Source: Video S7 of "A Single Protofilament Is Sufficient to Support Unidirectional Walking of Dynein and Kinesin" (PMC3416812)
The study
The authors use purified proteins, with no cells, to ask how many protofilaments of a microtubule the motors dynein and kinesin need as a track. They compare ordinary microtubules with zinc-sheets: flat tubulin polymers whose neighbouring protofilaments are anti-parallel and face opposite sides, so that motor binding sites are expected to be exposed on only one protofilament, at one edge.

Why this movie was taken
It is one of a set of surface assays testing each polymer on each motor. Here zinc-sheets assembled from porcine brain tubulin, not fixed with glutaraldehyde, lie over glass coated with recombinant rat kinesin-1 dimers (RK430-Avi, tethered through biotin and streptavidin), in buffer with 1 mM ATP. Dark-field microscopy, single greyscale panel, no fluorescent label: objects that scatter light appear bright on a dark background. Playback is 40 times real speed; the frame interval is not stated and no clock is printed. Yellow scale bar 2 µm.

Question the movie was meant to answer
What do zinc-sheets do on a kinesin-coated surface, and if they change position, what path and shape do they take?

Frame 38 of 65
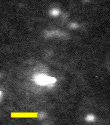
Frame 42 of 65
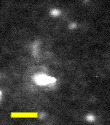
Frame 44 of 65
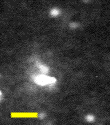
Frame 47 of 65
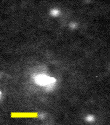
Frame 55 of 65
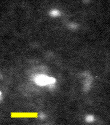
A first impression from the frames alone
Turning is suspended across the aggregate, then resumes with the same handedness. Seen: the sheet reaches the near flank pointing steeply into the aggregate (44-46), is unreadable at 47-48, and at about 49-50 a similar strip slides out of the opposite side on nearly the same heading. On earlier passes it would have turned by about 120° over a comparable time. By 50-52 it is bowed and turning counterclockwise again, at much the same pace. Inference: this tests the two explanations for circling. If the sheet is partly lifted off the motors during the crossing, an intrinsically curved polymer should stay curved and come out rotated, whereas turning that needs off-centre motor force should pause. The nearly straight passage therefore leans towards active, contact-dependent steering. It is not decisive, because the aggregate could have guided the sheet mechanically, and the sheet's identity is not followed through the glare.

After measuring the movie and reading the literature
Circling tubulin sheet deflected once by debris
In one of three completed passes beside a stuck clump, a tubulin sheet gliding in circles on kinesin crossed the clump and came out pointing much as it went in, then circled on the same way but somewhat slower; a deflection by the clump explains this better than a pause in turning.

First, what could not be tested: frame 47, the key moment, is unreadable, nothing shows motor contact or height, and the event occurred once. It therefore cannot decide why zinc-sheets circle.

A sheet about 1.8 µm long circles counterclockwise on kinesin and passes a bright stuck aggregate three times. On two of the three passes it skirts the upper side and keeps turning. On the third it crosses. The first reader saw it enter and leave on nearly the same heading, and inferred that turning stopped while motor contact was lost.

The net number holds. Heading changes by 4° between frames 44 and 49; 49 overlapping five-frame windows elsewhere give 110 ± 24°, never below 54°. Real sheet images implanted at the positions before and after are recovered within 16°, though errors reach 42° over the middle.

The proposed pause does not hold. The sheet still turned along the rim, 311 to 334° at frame 45, and by frame 48 had made no further headway, probably a step back. Light left the top of the aggregate as it appeared below. A straight path or constant turn at the usual speed misfits frame 49. A deflection fits better, by one of two routes. The fitted centre moves 1.16 µm across the body axis in two frames, against at most 0.30 µm clear of the event, which suggests slipping with partial release. But a sharply bent leading end, followed by the body, fits nearly as well from frame 45 as ordinary gliding fits another pass, though worse from frame 46. I therefore no longer claim a sideways slide.

Circling resumed with the same handedness, but at 17.5° per frame against 21.6 to 25.4° before, so 'much the same pace' is too strong.

Video S8 has one comparable contact. That sheet stalls on an object, yet its heading before and after agrees with usual turning, and it later reverses handedness. Loss of turning thus repeats in none of one, and a fixed bias of each sheet is not general.

An outside push resets heading whether circling comes from a curved sheet or from off-centre force, so the observation does not lean towards active steering. The paper shows circular paths and attributes them to a flexible ribbon; Fig 2, Fig S3, the text read and the supplementary methods mention no obstacle. Pinning and redirection of gliding microtubules are known (PMC9719553). What is left is one collision of a circling zinc-sheet.

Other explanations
1. Turning truly pauses because motor contact is lost, on a straight passage (about 12%). For: net +4°. Against: heading still rises until 45; the straight path at usual speed misfits frame 49 (1.04 against 0.57) and exits to the right of the observed exit.
2. A different polymer emerges (about 8%). For: identity is not followed through frame 47; turning afterwards is slower. Against: light leaves the top as it appears below, with similar strip size and speed.
3. Glare or saturation produces the effect (about 5%). For: errors up to 42° for a sheet over the middle. Against: at the measured positions before and after, implants stay within 16°, and unsaturated light itself moves from top to bottom.

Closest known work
Nearest: PMC9719553 (opened by keyword). Gliding microtubules pinned on an obstacle swing, spiral or fishtail. Same: an obstacle redirects a kinesin-driven polymer. Differs: microtubules, studied for breakage. Left as new: a single example with a circling zinc-sheet that afterwards circles the same way.
PMC5522458 (opened by keyword): gliding microtubules pause and change direction abruptly, linked to splitting, obstacles suggested; no circling sheet.
PMC5175155 (opened by keyword): protofilament bundles circle on kinesin, and a curved leading end steers a microtubule; no obstacle crossing.
PMC8866476 (opened by keyword): simulated microtubules follow their tips except on dissociation.
9 searches (36 as shown; 8 counted results), open literature only.

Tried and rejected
Moment tracking lost the sheet in the glare around 47-53; a first rod fit returned nothing and was replaced. Fitted curvature often sits at its bound and flips sign, and the fit at frame 35 jumps by 67°, so no claim on body curvature is made. My own first reading, a proven 1.2 µm sideways slide, was withdrawn after the tip-following test. Automatic S8 tracking failed; hand-seeded tracking was used.

